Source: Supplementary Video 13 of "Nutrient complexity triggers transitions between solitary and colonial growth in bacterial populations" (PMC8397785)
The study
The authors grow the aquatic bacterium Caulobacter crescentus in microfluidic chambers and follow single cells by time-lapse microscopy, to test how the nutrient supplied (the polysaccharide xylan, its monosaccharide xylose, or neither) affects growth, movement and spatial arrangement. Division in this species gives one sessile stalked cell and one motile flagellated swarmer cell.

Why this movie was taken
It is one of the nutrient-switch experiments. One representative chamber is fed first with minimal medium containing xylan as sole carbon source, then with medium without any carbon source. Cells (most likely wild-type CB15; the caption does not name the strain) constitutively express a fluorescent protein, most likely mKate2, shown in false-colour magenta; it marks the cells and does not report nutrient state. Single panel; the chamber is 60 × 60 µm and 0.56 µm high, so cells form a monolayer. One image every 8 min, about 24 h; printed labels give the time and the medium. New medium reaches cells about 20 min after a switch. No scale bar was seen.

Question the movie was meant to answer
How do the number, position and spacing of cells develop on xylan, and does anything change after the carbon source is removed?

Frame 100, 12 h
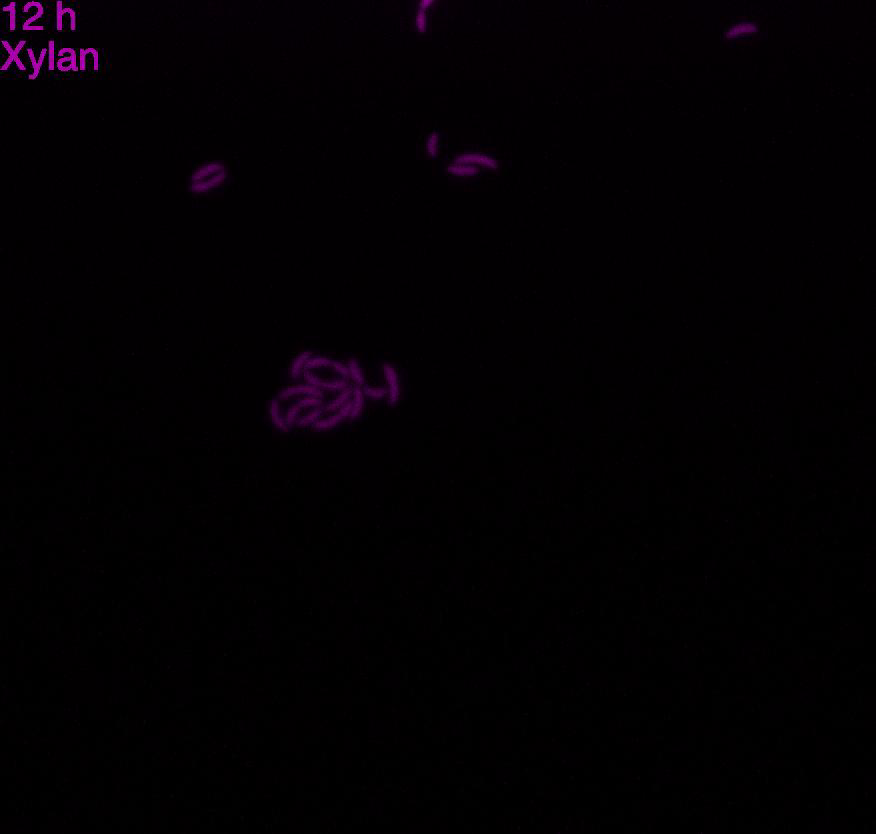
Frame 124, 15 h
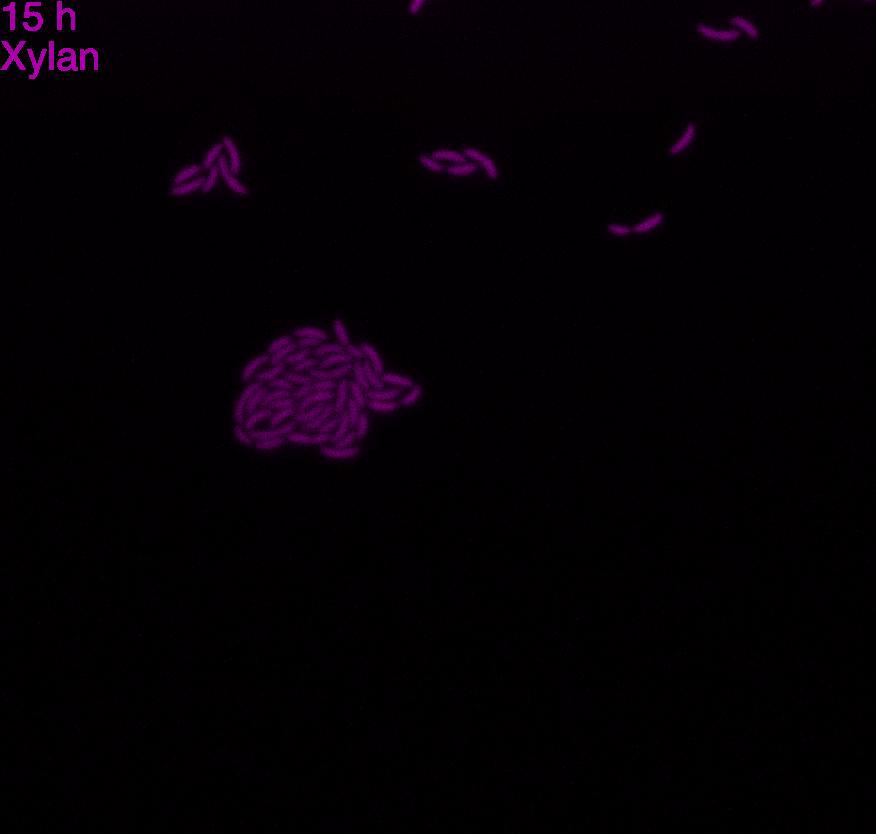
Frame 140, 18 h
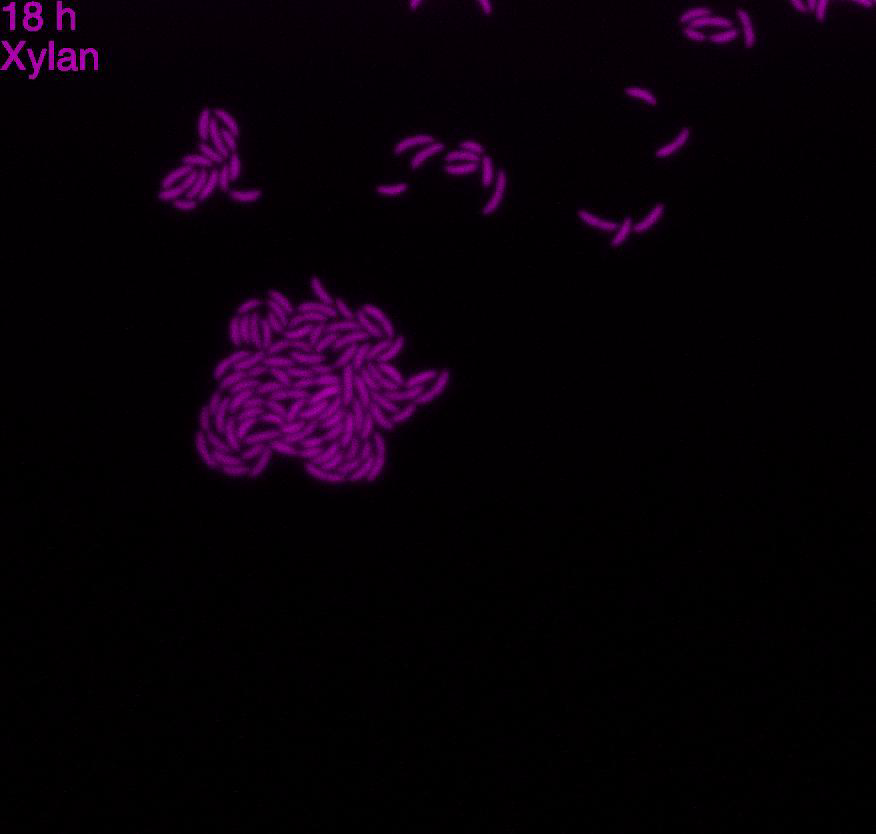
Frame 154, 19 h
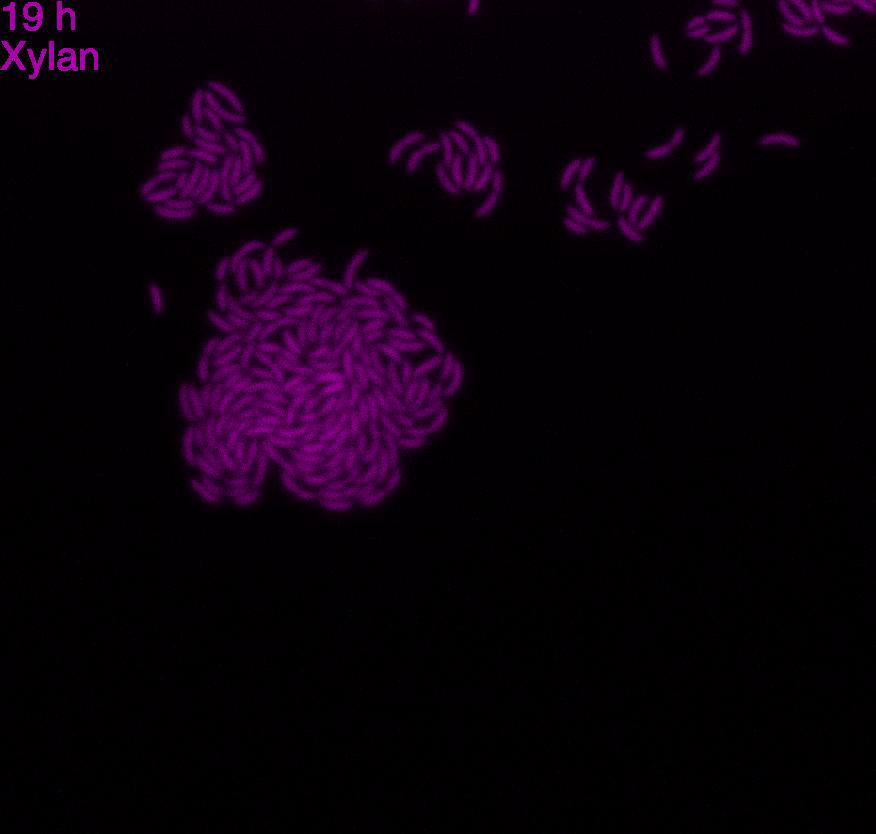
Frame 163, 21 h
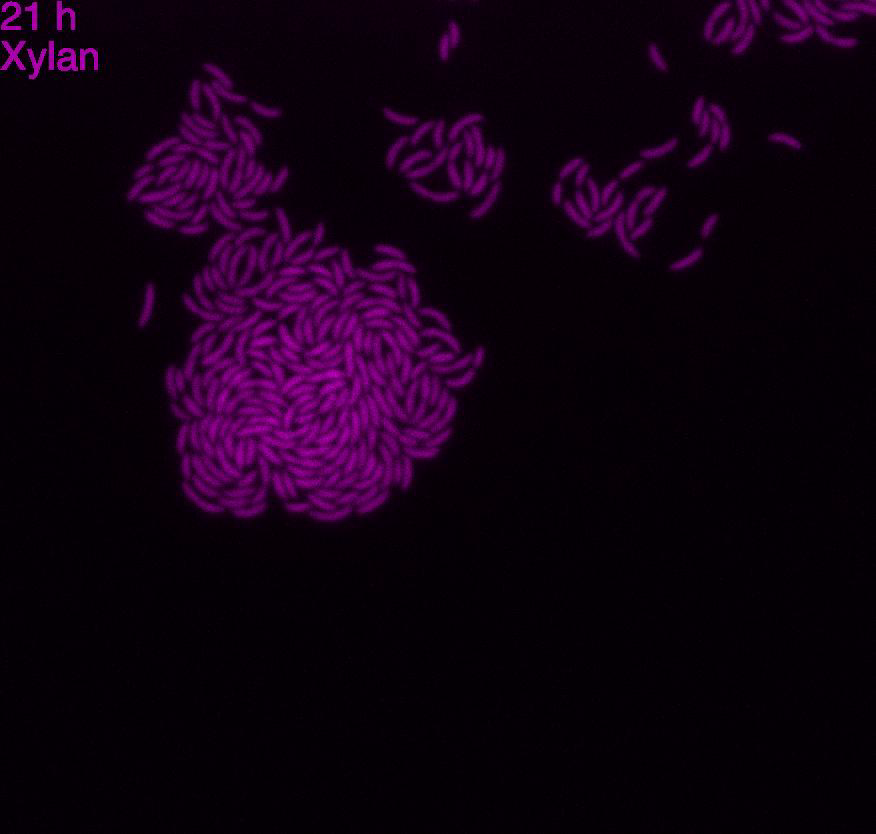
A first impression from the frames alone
Mobile cells colonise only one half of the chamber on xylan; cells enter the empty half within minutes of the carbon switch. Frames: in the sampled images up to 171, every new settler and satellite group arises on the founder side or in the corner beyond the middle group. The opposite half stays empty, although mobile cells have been produced for many hours. Under the no-carbon label, lone cells appear there at frame 174 and again at 176, 179, 181 and 187. Inference: on xylan, swarmers may be biased toward one side by a nutrient or oxygen gradient, by the chamber opening, or by flow. Loss of the gradient, or a change in flow, could remove that bias. The notes describe where cells went but not this consistent avoidance.

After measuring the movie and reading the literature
Empty half fills as the colony disperses
In one chamber, the half beyond the big colony held no lone cells on xylan and received them from 24 minutes after the no-carbon label, most simply because the colony beside it sheds few cells until the carbon is gone, although a preference for the chamber opening cannot be ruled out.

Caulobacter divides into a sessile stalked cell and a motile swarmer. The first reader saw that on xylan the half of this chamber beyond the big colony stays empty, then receives lone cells after carbon removal, and proposed that a gradient steers swarmers.

What cannot be tested comes first. Frames 8 min apart do not show which colony a swimmer left; flow and gradients were not measured; only this one movie has the no-carbon switch.

The pattern is real here. The deep region contains nothing above noise in 173 frames, then cells in 11 of 14. Joining consecutive positions, 0 of 30 free-cell runs reach the far half on xylan and 9 of 21 do afterwards. Entry begins 24 min after the label changes, close to the 20 min delivery delay. Yet a founder did move inward on xylan, into mid-chamber, and made the big colony.

Two readings remain. In the simpler one the far half borders only the big colony, and that colony releases little until carbon is gone. The colony is the nearest source for 5 of 46 new positions over 130 xylan frames, but for 16 of 34 over the last 14 frames, when its edge visibly loosens. If other groups alone supply cells, only 0.59 far-half arrivals are expected on xylan. That calculation assumes the colony is no source, so it permits this reading without proving it.

Measurements against it must stand beside it. Letting every group shed equally, about eight far-half positions were expected and none seen. All five positions nearest the colony on xylan lie on its opening side, against 6 of 16 later, although two of the five probably came from elsewhere. In two other xylan movies free cells also lie mostly toward the channel. Against a general avoidance, moving cells use the closed half in the fast xylan movie and a published xylan chamber is occupied in both halves. One cell entered the deep side about 40 min after a mock xylan-to-xylan switch, so a single entry does not require carbon loss; that colony stayed compact.

The paper reports dispersal after carbon removal, citing this movie and Supplementary Fig. 13a. I read that legend but could not open the image. Sides are not discussed in what I read. I judge this mainly published dispersal seen from the empty side (65%), with a bias toward the opening unresolved (20%).

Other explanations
(1) Bias of leaving cells toward the opening on xylan, lost at the switch, about 20%. For: 5 of 5 versus 6 of 16 on the opening side; 0 of 30 versus 9 of 21 far-half runs; all-source null deficit 8.2 expected, 0 seen; channel-side free cells in Videos 1 and 11. Against: one founder moved inward on xylan; in Video 6 on xylan moving detections per quarter from channel to closed end are 96, 360, 243, 461 (repeated counts, hand-set outline, different loading); Fig. 2a shows cells in both halves. Its cause (nutrient, oxygen, flow, or crowding on that side) is untested.
(2) Disturbance or flow change at the syringe swap, about 10%. For: in the xylan-to-xylan switch one cell enters the empty deep side at frame 40, some 40 min after the label. Against: that colony stays compact, and 10 mock-switch chambers kept rising in density.
(3) Chance placement of founders in one chamber, about 4%; it also contributes to which half is empty under every reading.
(4) Focus, scaling or detection artefact, about 1%: cell and noise signals differ more than 10-fold.

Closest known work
Nearest: PMC8397785 (source, opened): same dispersal after carbon removal. Left over and not found there: which side of the chamber free cells occupy, before and after. PMC11493405 (opened, passages): Vibrio cyclitrophicus leaves dense groups on a switch from alginate to digested alginate in similar chambers; different species and trigger. PMC10723716 (opened, passages): carbon starvation arrests Caulobacter as motile swarmers and raises soft-agar motility; no colonies. PMC9851616 (opened, passages): eDNA in low-oxygen areas promotes Caulobacter leaving biofilms; different cue. PMC9734745: abstract only, pili-based movement in gradients in Pseudomonas.

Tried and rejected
Hidden far-half cells in unsampled frames: none in 173 frames. First detector with an area and position cut missed far cells above its cut and was replaced (a check versus 9). All-source null favours avoidance; source-limited null removes the deficit but is partly circular. Video 8 uninformative. Searches on Caulobacter aerotaxis and dead-end chambers gave no direct match.

